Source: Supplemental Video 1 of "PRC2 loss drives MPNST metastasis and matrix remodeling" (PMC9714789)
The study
The authors use CRISPR/Cas9 to delete Eed or Suz12, two core subunits of PRC2, in mouse MPNST cell lines, and compare them with matched controls given a nontargeting guide (PRC2 wild type) in migration, invasion and mouse metastasis assays.

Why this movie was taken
It follows live cells plated at low density on a collagen matrix about 18 h before filming. Phase contrast, 10× objective, no fluorescent marker; cells appear bright on grey. One frame every 5 min for 20 h (241 frames). Three panels side by side, unlabelled; probably nontargeting control (left), Eed-deleted (middle) and Suz12-deleted (right), the order used in the paper's figure. The line is probably NC1 (from an Nf1/Cdkn2a-deleted tumor), but the caption does not say so. A white scale bar is at the lower left of each panel; its length is not given for the movie.

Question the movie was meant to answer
How do the cells move and interact with each other and with the collagen over 20 h, and does this differ between the three genotypes?

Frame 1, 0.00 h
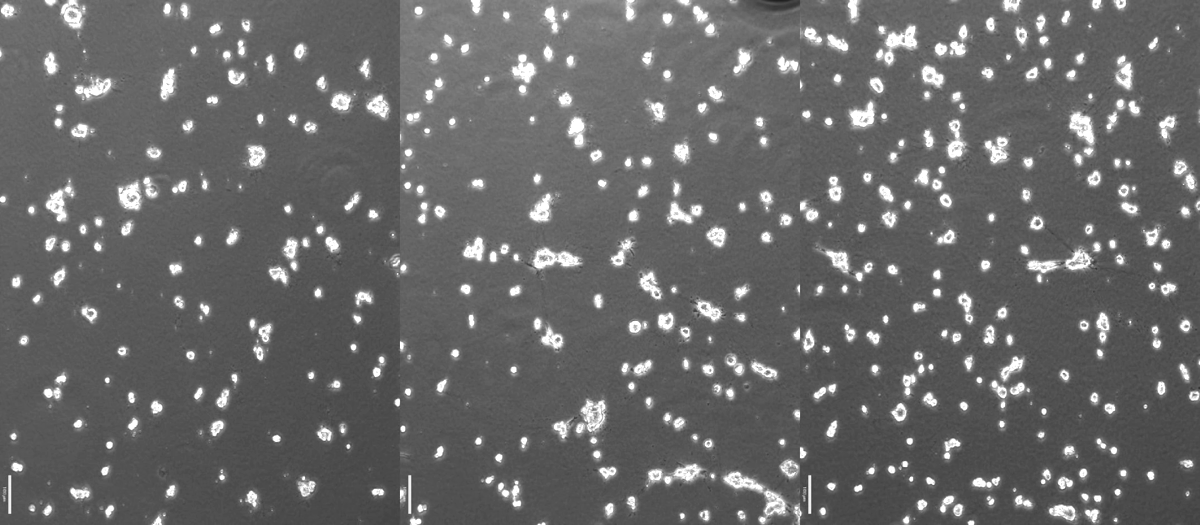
These are malignant nerve sheath tumor cells of the Schwann lineage, resting on fibrillar collagen like that of nerve and its surrounding stroma. Such cells normally grip collagen through integrins, pull on it with actomyosin and remodel it with proteases, and the fibers they align can in turn guide neighbors. PRC2 normally deposits H3K27me3 to keep developmental and mesenchymal genes silent. Losing Eed or Suz12 destabilizes the complex and erases the mark, so the experiment asks whether derepressed genes, possibly for matrix, adhesion or protease proteins, change how cells move and gather.

About 18 h after plating, most cells in all three populations are still compact and strongly refractile, which suggests weak spreading on a soft gel, though some may be dividing or dying. Singles, pairs and small clusters coexist; a still frame cannot say whether clusters came from migration, division or incomplete dissociation. In the presumed Eed-deleted population, several clusters bear short spiky protrusions, and a few form elongated chains. Fine dark streaks beside some clusters there, and near one in the presumed Suz12-deleted population, are probably collagen being pulled taut or thin cell processes. The presumed control is sparsest and the Suz12-deleted population densest, so encounter rates may differ regardless of genotype.

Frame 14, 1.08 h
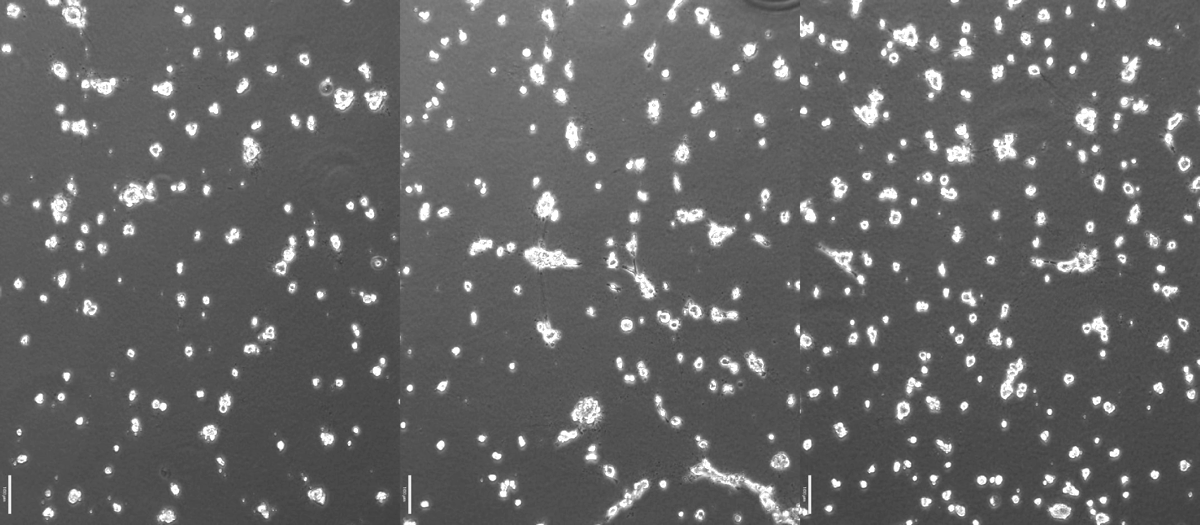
The presumed Eed-deleted cells are pulling on one another and on the collagen, so their groups join, break and reshape within an hour. Near the bottom of the field, separate clusters link into one continuous arc by about 0.3 h. The arc then parts before 1 h and its two pieces draw away from each other, as expected if actomyosin tension outmatches weak cell–cell or cell–matrix attachments. A spiky cluster higher up also splits in two, while a larger one rounds up, probably by cortical contraction and cohesion. Another small group extends long, forked processes toward neighbors.

From the first frame, a straight dark line runs from the lower of two stacked clusters toward a group roughly 130 µm below, many cell diameters away. This favors taut, aligned collagen over cell processes, though phase contrast cannot prove it. By 1.08 h a second dark strand crosses the shorter gap within the stack, and it looks more like a process sent out by the upper cluster.

In the presumed Suz12-deleted population, an elongated group shortens into its cluster and another sends out processes. Presumed control cells mostly shift locally and stay compact. With one field each and unequal densities, the genotype difference remains tentative.

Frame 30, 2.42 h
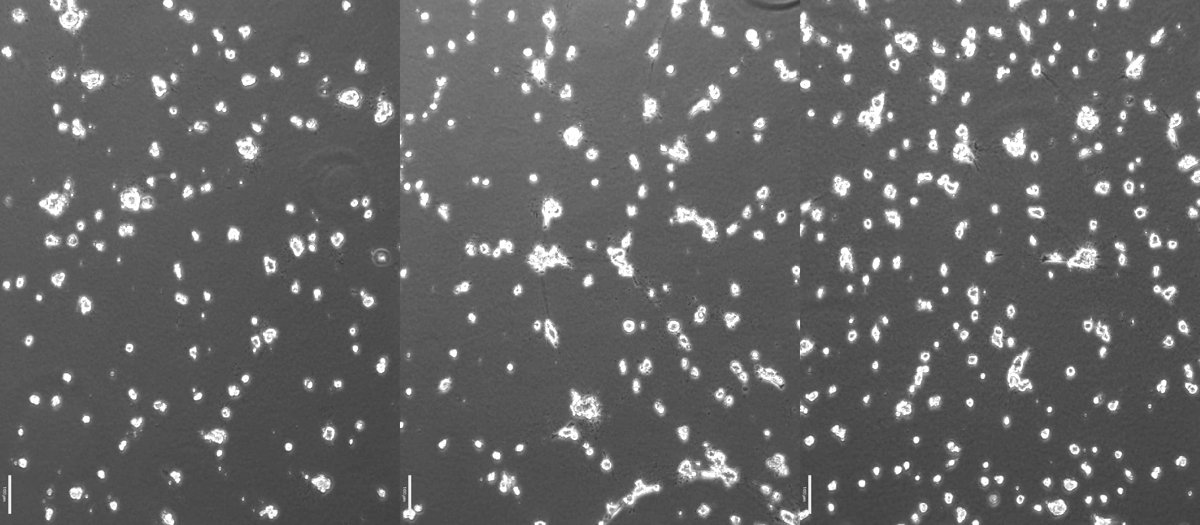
The presumed Eed-deleted groups are cycling between stretching and contracting, which lets them move and exchange partners. Near the middle of that field, an elongated group reaches a neighboring cell by about 1.5 h. Its far end then draws in, leaving a shorter group by 2.42 h that touches another cell above. This suggests front attachment followed by actomyosin-driven rear retraction, perhaps shared across several cells.

The longer piece of the former arc shortens into a lobed mass by about 2 h, then partly separates, so contraction both gathers cells and strains weak contacts. The large round cluster becomes irregular and spiky; its rounding was temporary. Below the stacked clusters, a group narrows along the dark line, consistent with guidance by taut collagen.

In the presumed Suz12-deleted population, a spiky group comes apart while cells elsewhere form a short chain. Presumed control cells also gather into larger clusters, but these mostly stay compact, so clustering itself does not distinguish the genotypes; shape and turnover might.

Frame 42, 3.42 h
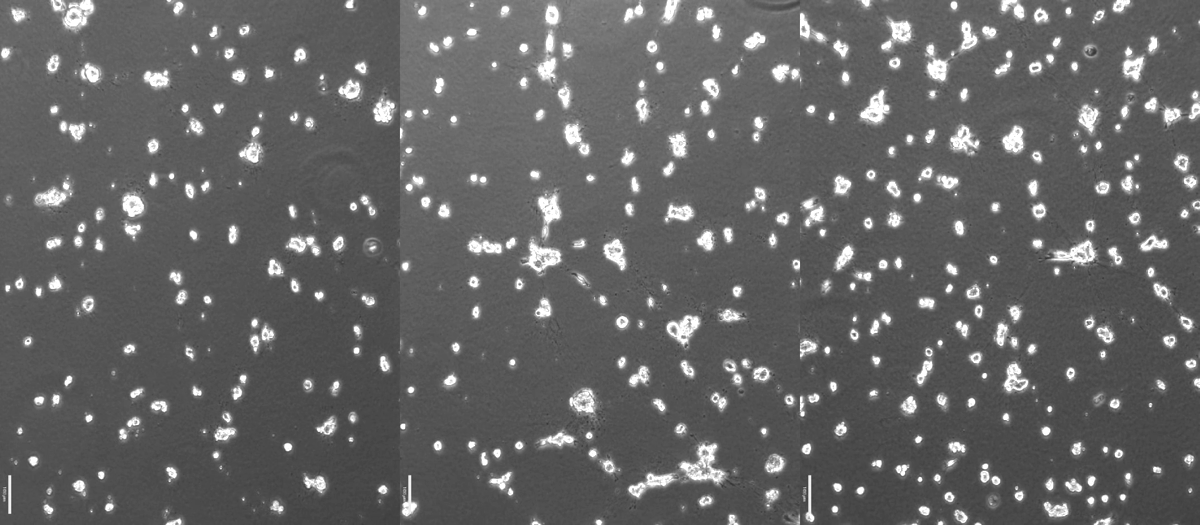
The presumed Eed-deleted groups keep remodeling through repeated stretch and recoil, and their attachments prove reversible. The two pieces of the former arc touch again at about 3.3 h through a thin tip, so earlier separation left them able to regain contact. Nearby, two small groups merge by 3.42 h, while an elongated group above them divides into two compact ones by about 3.0 h. The upper stacked cluster draws out a tail that reaches the lower one by 3.42 h as a stalk, so a dark line between clusters can become a path for cells.

Below the stacked clusters, the elongated group trails a long tail at 2.75 h, then pulls up into a compact mass by about 3.1 h. Faint dark streaks remain where the tail lay, probably deformed collagen or retraction fibers. Another stretched group shortens between 3.08 and 3.25 h, apparently leaving a cell behind. This slow extension and quicker shortening fits actomyosin tension overcoming rear adhesions.

The large cluster rounds again by 2.75 h, then roughens slightly, suggesting cohesion and protrusion alternate. Presumed Suz12-deleted cells also bridge and retract, and one cluster keeps a long, flat cell with a forked tip stretched out from it. A presumed control cluster rounds up, so contractility is not unique to the mutants.

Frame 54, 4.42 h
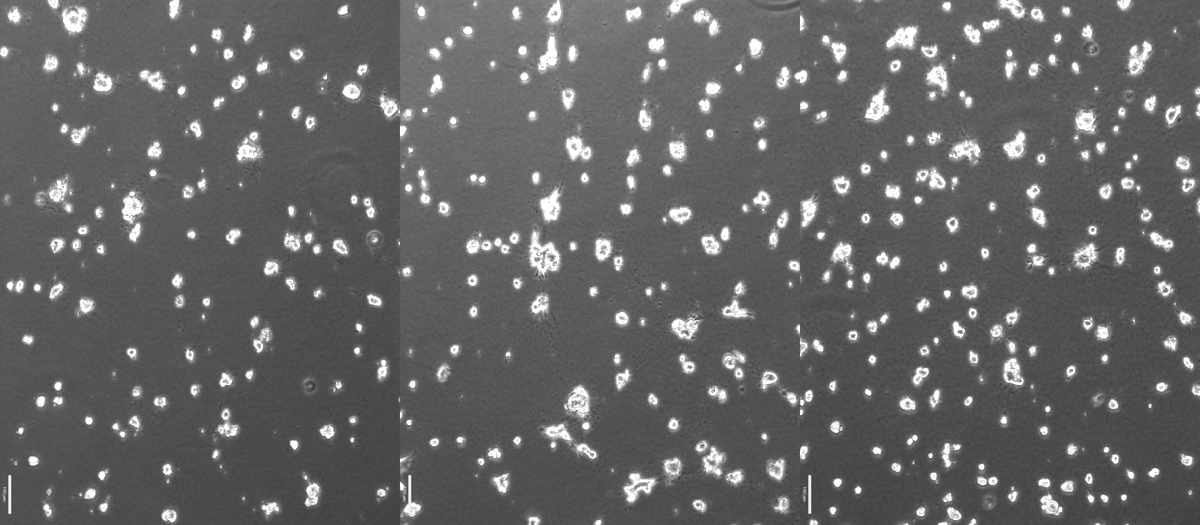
The presumed Eed-deleted cells are drawing one another in along shared lines of tension, then losing contacts that cannot hold. On a dark line running obliquely from the lower stacked cluster, a spindle-shaped cell shortens toward that cluster and joins it by about 4.1 h. A second cell farther out stretches along the same line at 4.08 h, steps about 30 µm toward the cluster, and is round again by 4.25 h, still alone. Two cells using one path strengthens the case for guidance by aligned collagen, although thin cell processes could also tow them; the second shows that one pull-and-recoil step moves a cell only partway. The stalk joining the stacked clusters withdraws by 3.92 h.

The rejoined arc tears again by 3.83 h and its pieces compact, so its renewed contacts were no more durable.

In the presumed Suz12-deleted population, the long flat cell stretched from the spiky cluster lets go between 4.25 and 4.33 h. It recoils to its outer, forked end and rounds up as a separate cell, leaving a spiky round cluster. Such abrupt recoil suggests that its attachment to the cluster failed under stored tension while its grip on the matrix held. Presumed control cells mostly stay compact and shift locally.

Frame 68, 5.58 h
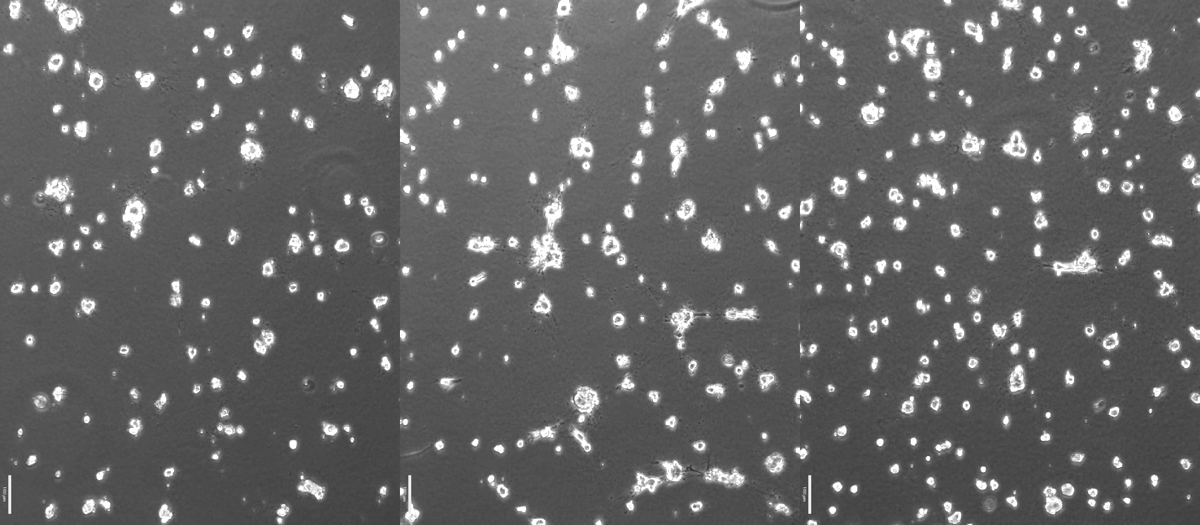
Presumed Eed-deleted cells are pulling toward one another across gaps, forming lines before they make contact. Right of the field's center, a cell group stretches into a rod pointing at a neighboring cluster by 5.00 h. That cluster turns spiky by 5.17 h, draws in a small cell from below, and by 5.58 h a thin strand reaches toward the rod. Reciprocal alignment like this suggests cells sensing tension in shared collagen, with actomyosin pulling from both ends, though direct process contact could add to it.

Near the bottom, clusters link into a chain by about 5.0–5.2 h, then a gap opens while dark strands still span it, probably collagen or retraction fibers under tension. The stalk between the stacked clusters also re-forms, so these links are reusable.

In the presumed Suz12-deleted population, the cell that had let go of the spiky round cluster stretches back toward it from about 4.9 h and rejoins by 5.58 h. Its release was therefore reversible, matching the Eed-deleted behavior. One presumed control group elongates; most stay compact.

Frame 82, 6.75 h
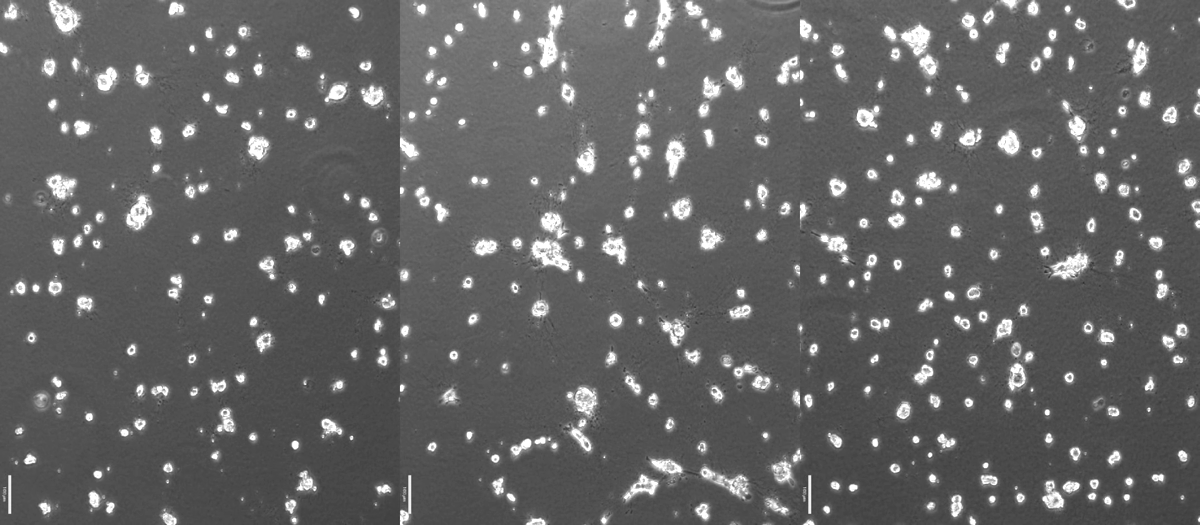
Lines of tension between the presumed Eed-deleted groups do not always end in a merger. The dark strand from the spiky cluster reaches the rod by 5.75 h, but most of it recoils by 6.00 h. The rod then shortens into a compact pair between 6.00 and 6.33 h, while the cluster sends an arm the opposite way. Adhesions probably failed under load, leaving a fainter line of deformed collagen or cell remnant.

That new arm points along a streaky path toward a cluster beside the stacked pair, which takes in a small cell and elongates toward it. The cells may be switching to another tension path. The stacked clusters draw closer as their stalk shortens. Near the bottom, the near cluster stretches along the strands at 6.50 h, a cell breaks off it into the gap by 6.58 h, and the far cluster reaches back and appears to take that cell up by 6.75 h. Tethers or aligned fibers would guide such a hand-over even though the clusters themselves stay apart.

In the presumed Suz12-deleted population, the newly joined cell is absorbed into a compact spiky cluster. A long presumed control group also compacts, so contraction remains shared.

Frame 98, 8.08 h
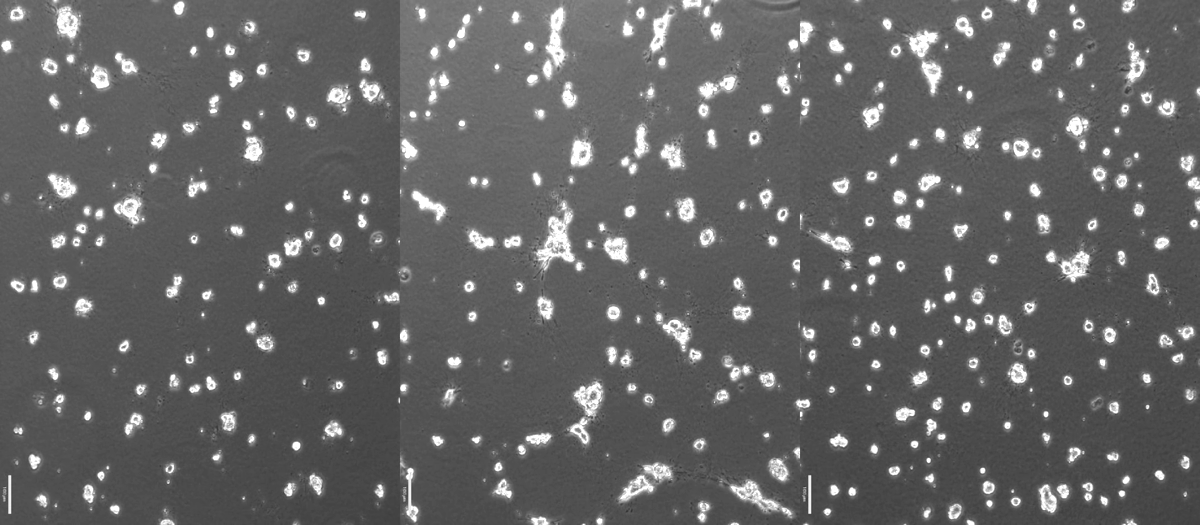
The presumed Eed-deleted stacked clusters have now merged, the clearest case so far of a tension link ending in union. Their short stalk closes by about 7.2 h, and the pair stays a single triangular mass through 8.08 h, with long spikes fanning from its lower side. Contraction probably brought the cells close enough for broad cell–cell adhesion to hold, while the spikes keep gripping surrounding collagen.

The switch of path suggested earlier did not lead to contact. The spiky cluster's new arm proves to be a cell: it breaks off between 7.33 and 7.42 h and stays outside as a small separate cell. The cluster then rounds up, as does its partner; by 8.08 h it stretches the opposite way, toward small neighbors. Near the bottom, a small cell appears to cross the gap back toward the near cluster between about 7.2 and 7.6 h. Two pieces of the chain join there, but the far cluster stays separate despite stretching along the strands by 7.67–7.83 h.

In the presumed Suz12-deleted population, the elongated spiky cluster recoils into a compact mass that keeps radiating processes, and another cluster draws out a tapered piece. Presumed control groups mostly stay compact, although one near the bottom elongates briefly.

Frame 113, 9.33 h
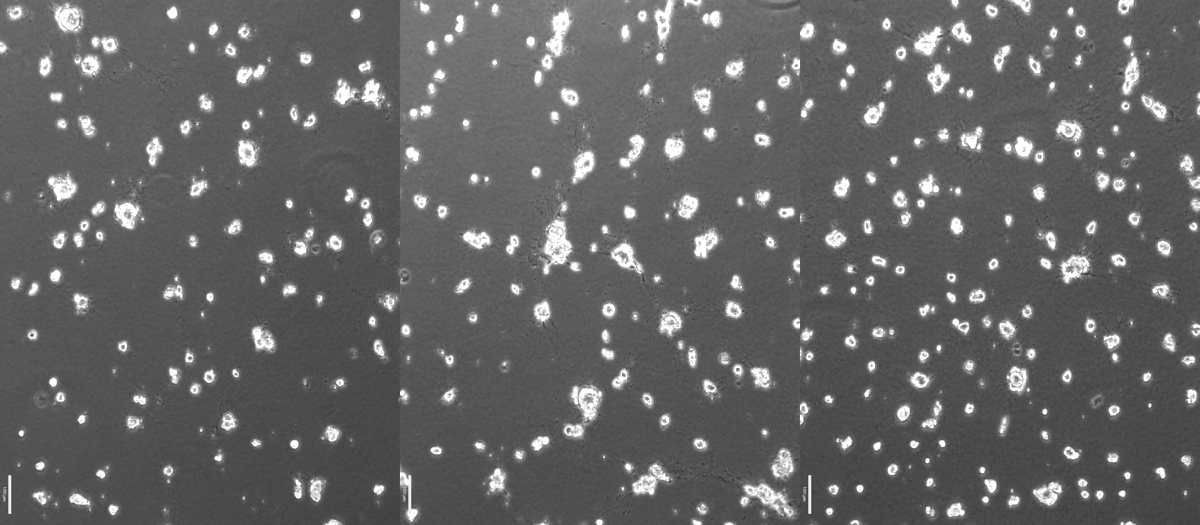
Presumed Eed-deleted cells are reusing an old tension path, this time over a shorter distance. The cluster beside the merged mass points toward a small cell on the streaky path by about 8.5 h. The small cell becomes a spindle by 8.9 h, and a tapered bridge joins them by 9.2–9.33 h. Aligned collagen probably outlasts a failed link and guides the next, although a cell process could be towing. The spiky cluster at the far end rounds up instead of answering.

The merged mass stays united as its lower spikes shorten, so cohesion holds while its grip on the matrix relaxes. Elsewhere a linked pair separates by 8.5 h, and one member takes in a small cell from below by 8.9 h. A chain near the left edge breaks into separate cells. Near the bottom, the strand-spanned gap stays open.

In the presumed Suz12-deleted population, a cell with a long process becomes compact by about 8.9 h, while an upper group divides in two. Presumed control cells mostly shift locally, but two neighboring clusters become spiky, so protrusion is shared too.

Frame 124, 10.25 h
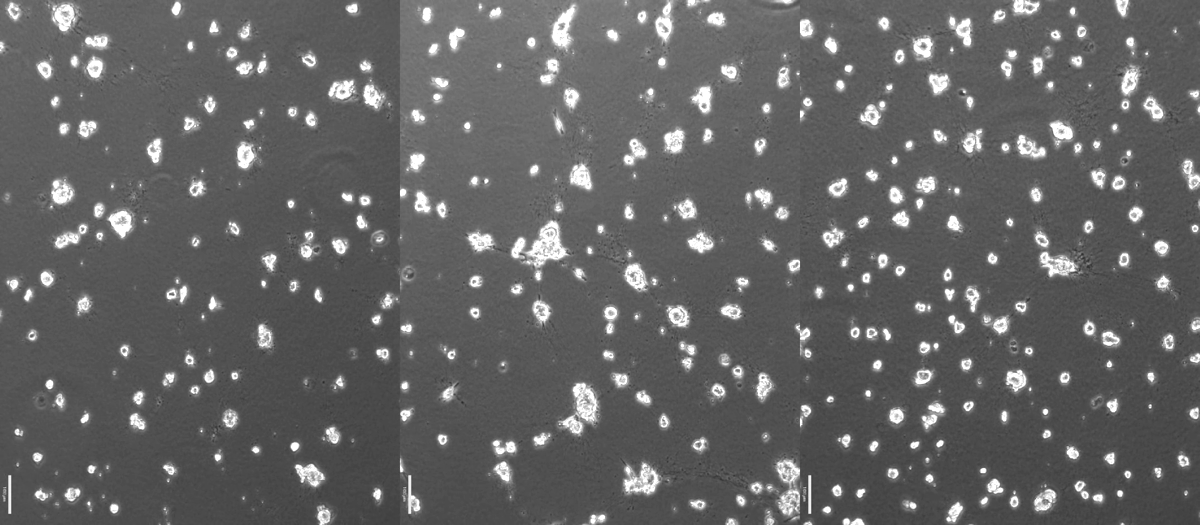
The presumed Eed-deleted cells are now travelling as a group along an old tension path, not only pulling neighbors in. The cluster beside the merged mass takes up its tapered bridge and lengthens along the path by about 9.7–9.8 h. It then shortens into an oval farther along by 10.25 h, still apart from the spiky cluster ahead. Front grip followed by rear contraction would explain this; the dark, granular patch behind it is probably deformed collagen or cell remnants.

The merged mass broadens its base and by 10.25 h extends toward a cluster on its other side, which tapers back along a fine line, so tension is being redirected. The large round cluster elongates and joins its lower neighbor by about 9.8 h. Near the bottom, the far cluster recoils from the strand-spanned gap between 9.50 and 9.67 h, yet the strands remain, favoring persistent collagen over living processes.

A presumed Suz12-deleted cluster also stretches beside dark streaks, and two presumed control clusters appear to join, elongate and compact.

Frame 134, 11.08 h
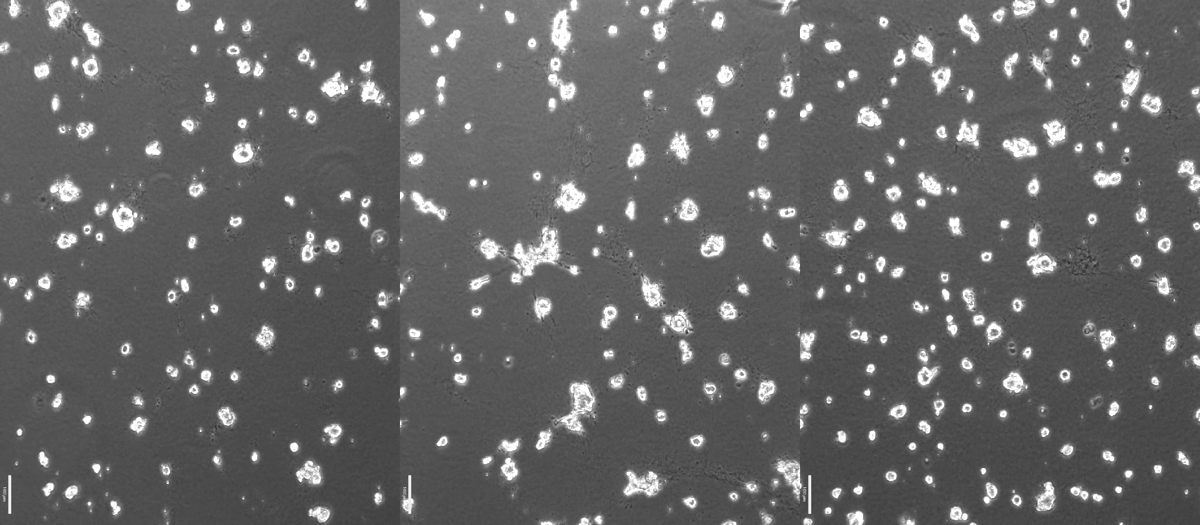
The presumed Eed-deleted group keeps travelling along its tension path and has almost reached the spiky cluster ahead. It advances with spikes at its leading side, lengthens toward that cluster, and by 11.08 h their processes nearly meet; contact is not certain. The dark granular patch stays behind, supporting a remodeled matrix or cell-remnant trail.

The merged mass spreads into a lobed, spiky shape as it extends toward the cluster beside it, and their gap narrows. It also stays linked by a thin strand to a small cell on its opposite side, so it is probably pulling in several directions without losing cohesion. The cluster above rounds up by about 10.4 h, shifts toward the mass and apparently takes in a small cell, leaving another dark trail.

The presumed Suz12-deleted cluster stretched beside dark streaks shortens to a compact mass by about 10.8 h, exposing a similar patch behind it. Shared rear retraction makes this less likely to be Eed-specific. Presumed control cells mostly stay compact.

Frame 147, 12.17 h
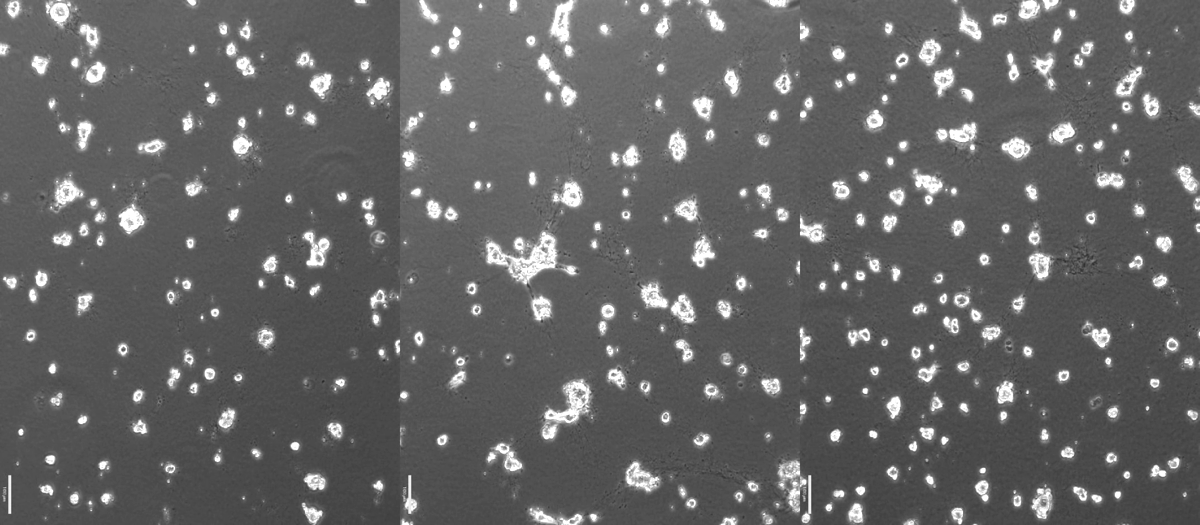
The presumed Eed-deleted merged mass has taken in the cluster beside it, so tension ends in union a second time. The mass first draws in and bristles with spikes by about 11.7 h. The cluster is then linked by 11.8 h, and by 12.17 h one bowed, continuous body spans both. Its concave edges suggest a cohesive sheet contracting between anchored corners, with dark lines still running to the cluster above.

The travelling group did not gain lasting contact with the spiky cluster. Their near-touching processes withdraw by 11.4 h and both compact; from 12.0 h the group stretches toward it again, still leaving a narrow gap. Repeated probing fits weak adhesions failing under load. The large cluster's lower neighbor draws into an arm that reaches another cell by 12.17 h.

In the presumed control, several neighboring cells gather into a lumpy group and another cluster becomes angular. The presumed Suz12-deleted cluster lengthens again, while its dark patch stays put, favoring altered matrix or remnants.

